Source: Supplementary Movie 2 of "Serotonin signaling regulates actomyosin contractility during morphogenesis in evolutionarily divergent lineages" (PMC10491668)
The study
The authors use live imaging and genetics in Drosophila embryos, plus drug treatment in chick embryos, to ask whether serotonin and its receptors play a part in tissue movement and cell mechanics during gastrulation and axis extension.

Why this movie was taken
It compares a control embryo (top panels) with an embryo null for the serotonin receptor 5HT2A (5HT2A-/-, bottom panels), in the ectoderm during germ-band extension. Left panels: sqh::mCherry, the tagged regulatory light chain of Myosin II. Right panels: Ecad::GFP, E-cadherin, which outlines cell-cell junctions. The paper calls vertical junctions DV-oriented and transverse junctions AP-oriented, and separates junctional Myosin II from the medial-apical pool. Each frame is a maximum projection of the 10 apical planes, 0.5 µm apart, taken with a 100X objective every 15 s. The printed clock runs from -05:00 to 20:00 (min:sec); the event used as time zero is not stated for this movie. Scale bar 10 µm.

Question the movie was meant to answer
Does loss of 5HT2A change the amount, location or dynamics of Myosin II and E-cadherin in the ectoderm during germ-band extension, and if so how?

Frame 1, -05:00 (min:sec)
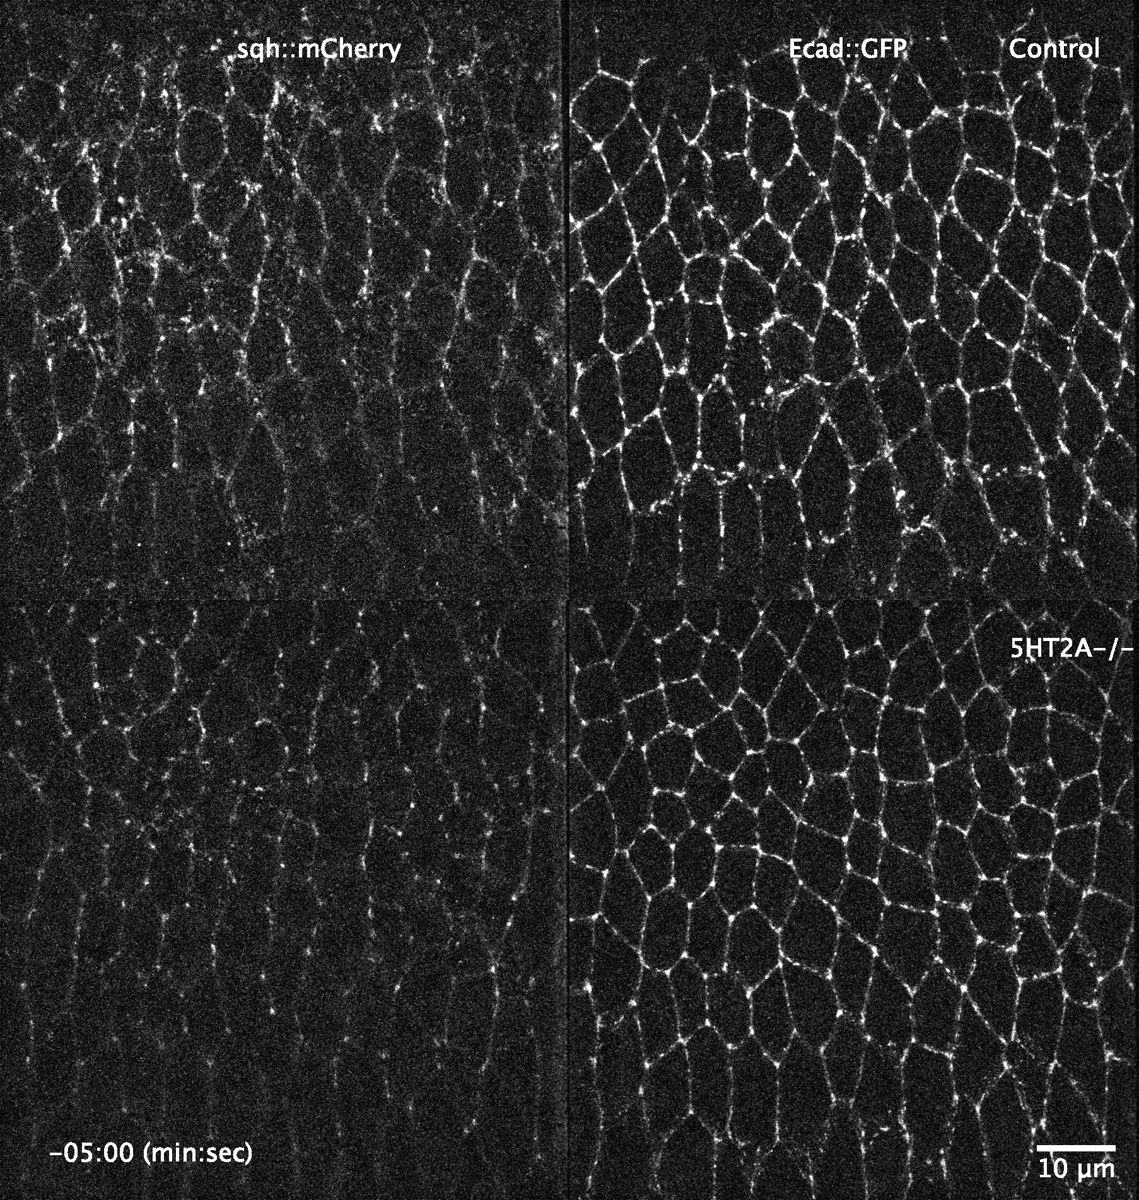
The ectoderm is a single-layered epithelium that is about to lengthen along the head-tail axis by exchanging neighbours. E-cadherin holds the cells together at adherens junctions, and Myosin II pulls on the actin attached to them. In earlier work on this tissue, Myosin II enriched on DV-oriented junctions shrinks them, while medial-apical pulses help drive the shrinkage; new AP-oriented junctions then grow. GPCR signalling through Rho1 and Rok activates both Myosin pools. 5HT2A is itself a GPCR, so the test is whether its loss weakens this contractile machinery or the adhesion it pulls against.

Both sheets are intact, with closed E-cadherin outlines and no obvious neighbour exchange to judge yet. Many cells are elongated along DV, especially farther down each field, probably stretched by mesoderm invagination. Myosin II already favours vertical junctions in both genotypes, so some planar polarity survives without 5HT2A. Control cells carry more Myosin II, on junctions and in apical clusters, whereas mutant cells show thinner, sparser lines. Control E-cadherin is coarser and clustered; in the mutant it looks finer, with bright vertices. Myosin II fades toward the lower edge in both, where tissue curvature may also dim it. With one embryo each, stage or expression differences could contribute.

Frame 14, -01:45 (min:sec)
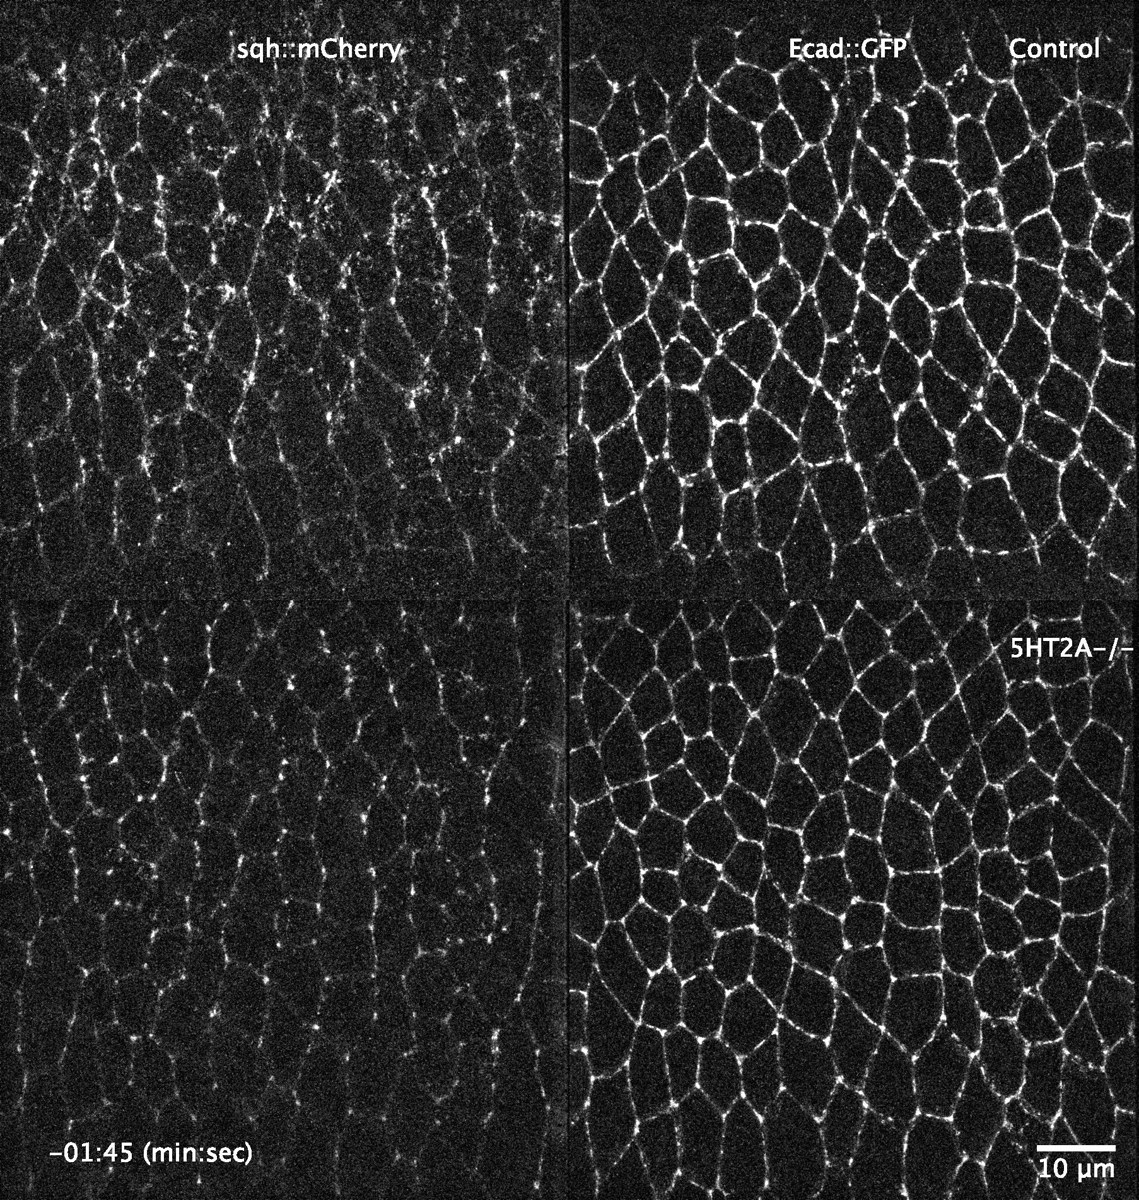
Both ectodermal sheets slide along DV toward the lower edge, probably drawn by mesoderm invagination, while each loads Myosin II onto its DV junctions. Lower rows move about 8–10 µm and upper rows about 11–14 µm, so control and mutant cells also converge along DV at a similar pace. DV-junction Myosin II rises by about a quarter in the control and by somewhat more, from a lower start, in the mutant, which still carries only about two-thirds as much. The medial-apical pool differs more: control clusters multiply and change place between time points, as expected of pulsatile actomyosin, whereas mutant medial Myosin II does not rise. Control Myosin II reaches farther down the field partly because strongly loaded rows are carried there. Loss of 5HT2A therefore appears to lower both pools without stopping junctional recruitment or its orientation.

Control E-cadherin changes from beaded to brighter, more continuous junctions, so its early coarseness was partly a passing state. Mutant junctions firm up too but remain finer. Cells low in the field are less DV-stretched in both embryos, partly because the movement brings different cells into view. Control has some very small apices and short junctions, but I cannot confirm a completed neighbour exchange.

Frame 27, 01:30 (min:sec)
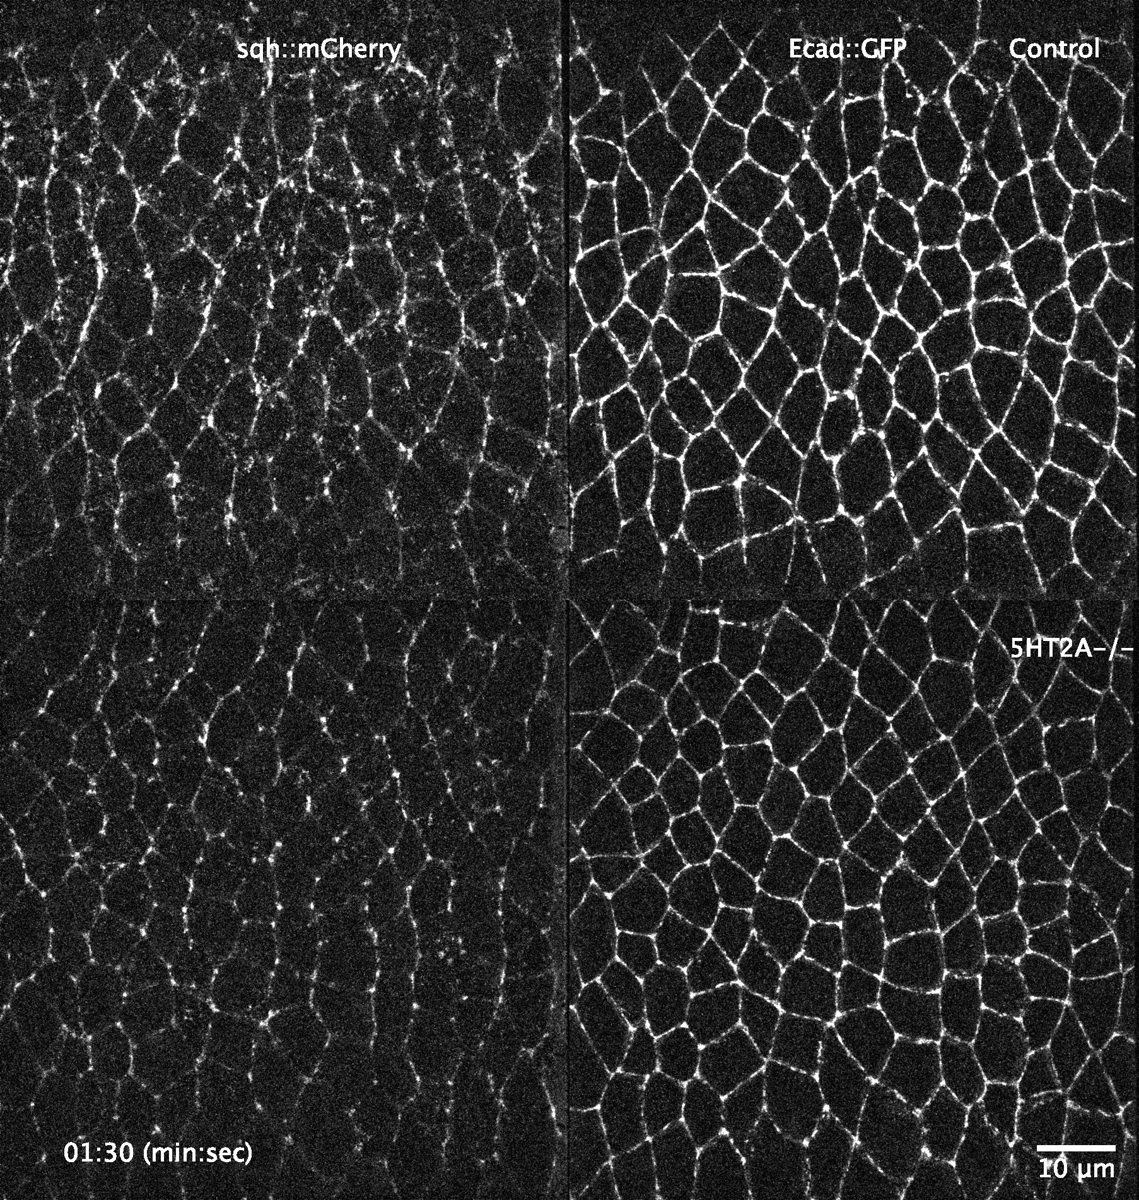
The control ectoderm organises its Myosin II into longer, multicellular DV lines, and the first clear neighbour exchanges occur in both genotypes. In the control mid-field, two AP neighbours separate at about 01:15 and the cells lying along DV between them meet; a mutant pair high in the field does the same at about 00:30. Such an exchange, from a shrinking DV junction to a new contact between DV neighbours, is what lengthens the tissue. DV-junction Myosin II rises in parallel in the two embryos, leaving the mutant at about 70% of control, so a lower level is still enough for some cells to exchange. The medial pool does not follow: control clusters persist, mostly in the upper cells, and keep changing place, while mutant medial Myosin II stays near half the control level with almost no bright clusters.

Both sheets slide another 6–11 µm along DV, upper rows farthest, so Myosin-rich control rows now occupy places where faint rows lay before. Control E-cadherin stays brighter and more continuous than in the mutant, although some steep junctions remain beaded. Control cells are increasingly angular, and low in the field four nearly meet at a point, a possible next exchange.

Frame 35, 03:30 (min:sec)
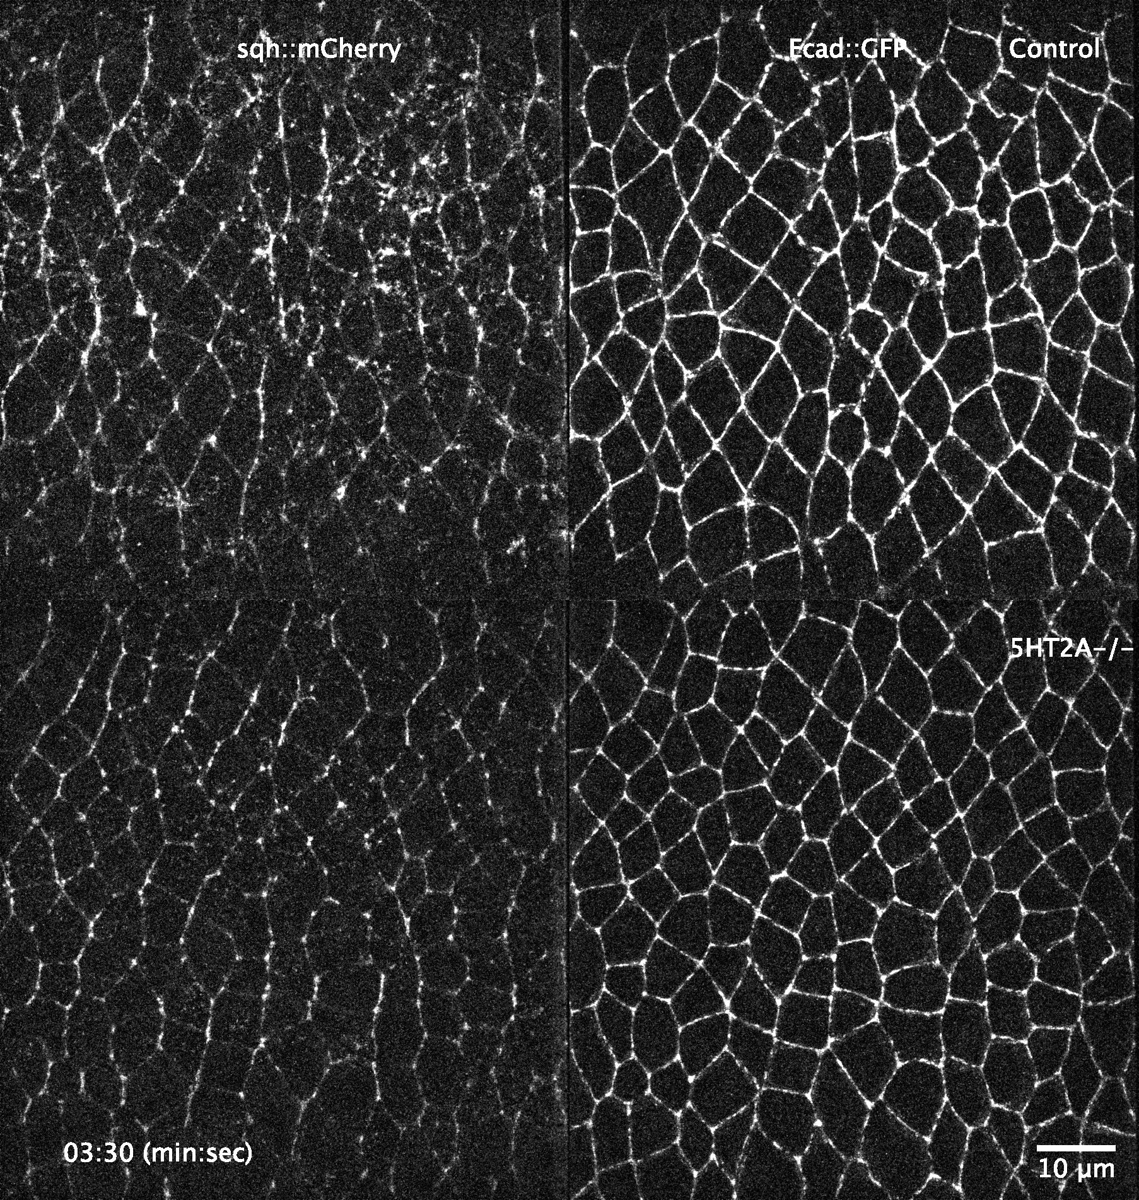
The mutant ectoderm now narrows its junctional Myosin II deficit, while the control remodels a network that has stopped growing. Mutant DV-junction Myosin II rises by about 15% and control stays level, so the mutant reaches roughly 80% of control. Its medial pool stays at half, with few clusters. In the control some vertical lines, notably on the left, are less continuous than two minutes ago, while other DV junctions stay strongly loaded and coarse medial-apical clusters crowd the upper cells. The balance shifts between neighbouring time points, so this is probably pulsatile turnover.

Neighbour exchange proceeds in both. Low in the control field and at upper left, AP neighbours lose their DV junction and the cells lying along DV between them meet along a new contact. Two mutant groups near the upper edge do the same by about 03:15. The near four-cell contact low in the control field persists, with Myosin II gathering around it in a star, so several cells probably pull on a shared vertex that has not yet opened a new junction. Mutant E-cadherin is continuous but still finer than control.

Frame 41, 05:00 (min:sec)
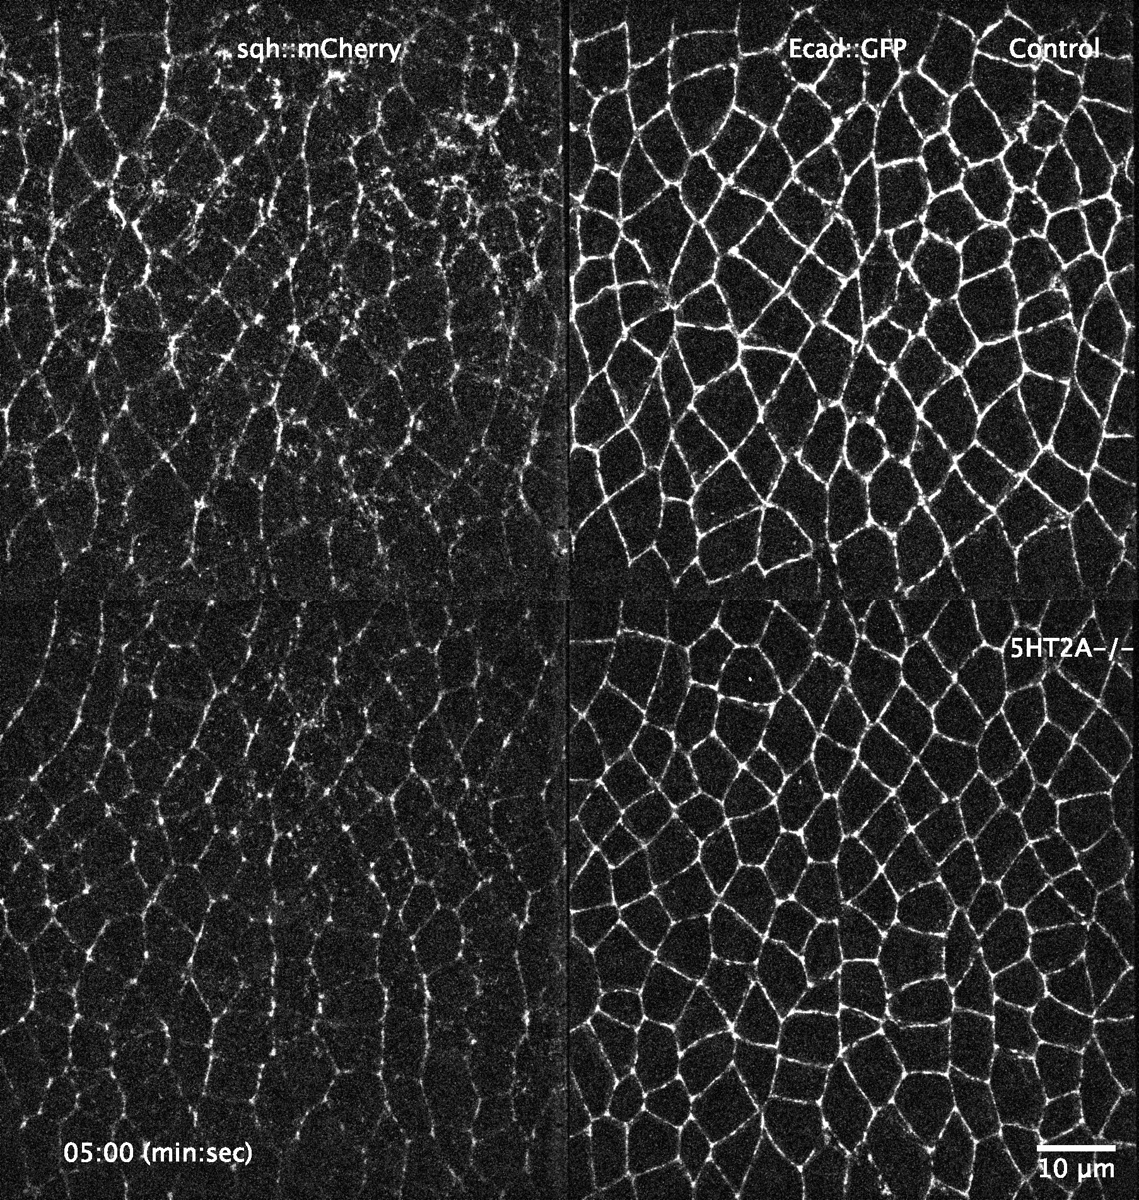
The control ectoderm keeps cycling Myosin II between strong and weak states while its cells exchange neighbours and the sheet lengthens. Medial-apical clusters thin around 04:00 and gather again by 05:00, coarsely in the upper right, and linked vertical lines stand out on the left and through mid-field. Such recovery within a minute suits repeated Rho1–Rok-driven pulses. Two control groups exchange neighbours, in mid-field at about 04:15 and at upper left by 05:00. Control cells spread apart along AP at about 4% per minute while drawing together along DV; mutant cells converge almost as fast but extend along AP at only about 1% per minute. Weaker Myosin II thus goes with slower extension, though forces from outside the field could also differ.

The star of Myosin II at the low four-cell contact weakens after 04:00, and that contact is still unresolved. At mid-field, a narrow beaded apex between small control cells becomes almost closed, probably through local contraction. Mutant Myosin II keeps its vertical bias and steady DV lines, without a comparable medial rebound. A mutant group near the upper edge completes an exchange at about 04:30, so this Myosin II level still supports junction remodelling.

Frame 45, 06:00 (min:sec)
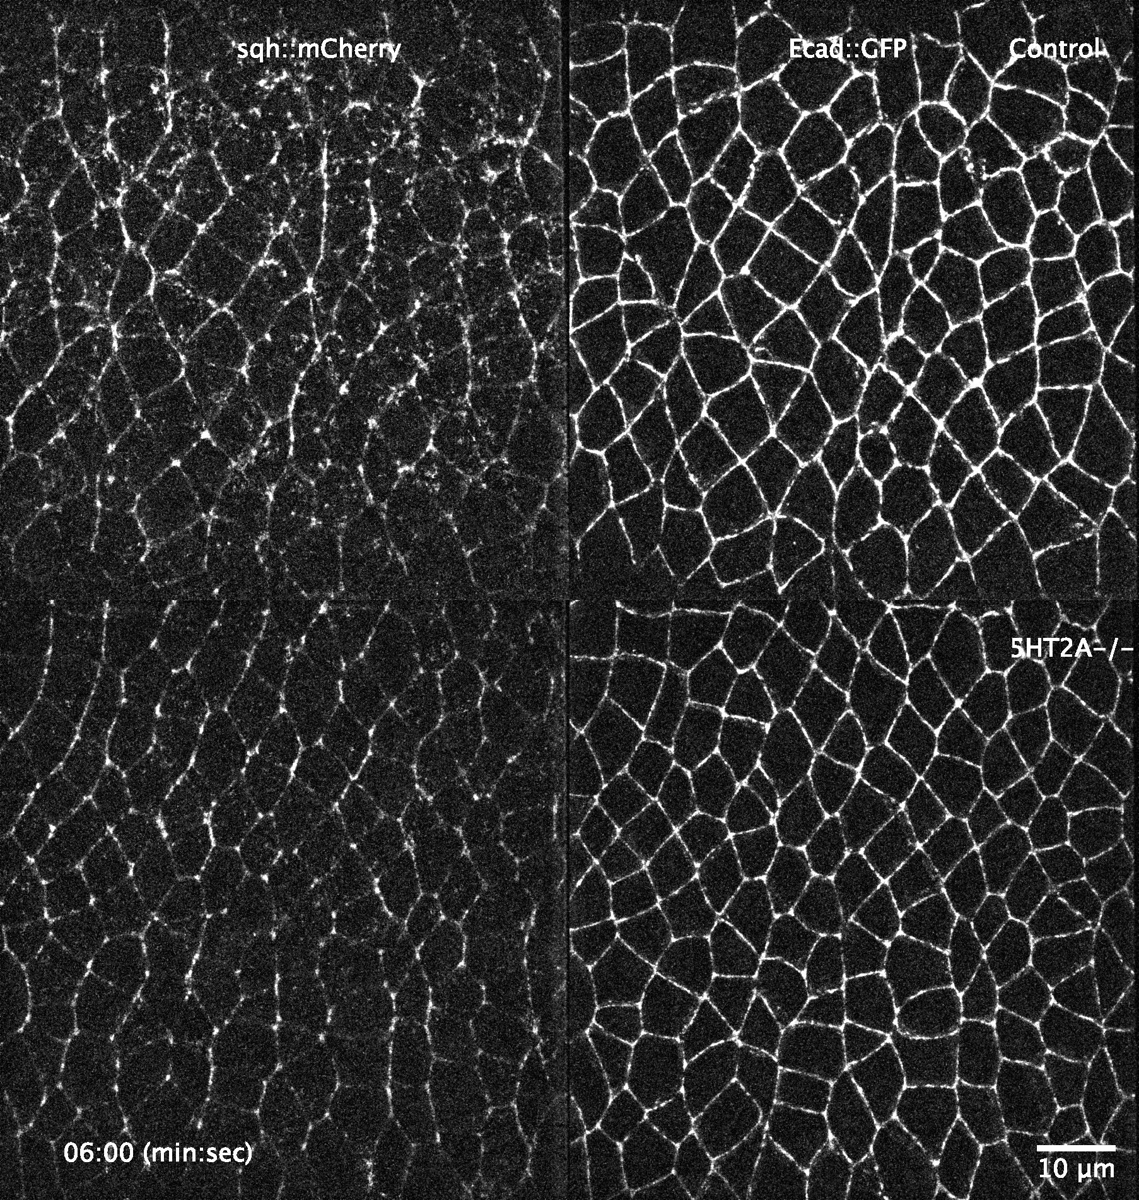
The control ectoderm keeps the pulling load moving between cells, so tension is repeatedly redistributed over a network that stays in place while the sheet extends. Myosin II lines on the left weaken around 05:30, partly recover by 05:45, then thin again, while one multicellular DV line through the upper mid-field becomes strong and nearly straight, as expected of a cable under tension. Coarse medial-apical clusters thin in the upper-right cells but remain near the upper edge. In the lower mid-field, AP neighbours separate at about 05:15 and the cells above and below meet between them, a completed exchange. Control cells spread along AP at about 4% per minute, the mutant at under 2%.

The narrow, beaded apex between small mid-field cells has collapsed almost to a line. Its E-cadherin breaks into bright clumps, probably because junctional membrane crowds or buckles as the apex shrinks. A small rounded apex just below persists with an irregular outline. Low in the field, several junctions still meet at one vertex without clear resolution.

Mutant DV-junction Myosin II holds steady in thin lines, with medial clusters scarce and E-cadherin finer. A mutant group in the upper left exchanges neighbours by about 05:45, so reduced Myosin II slows the tissue without blocking exchange.

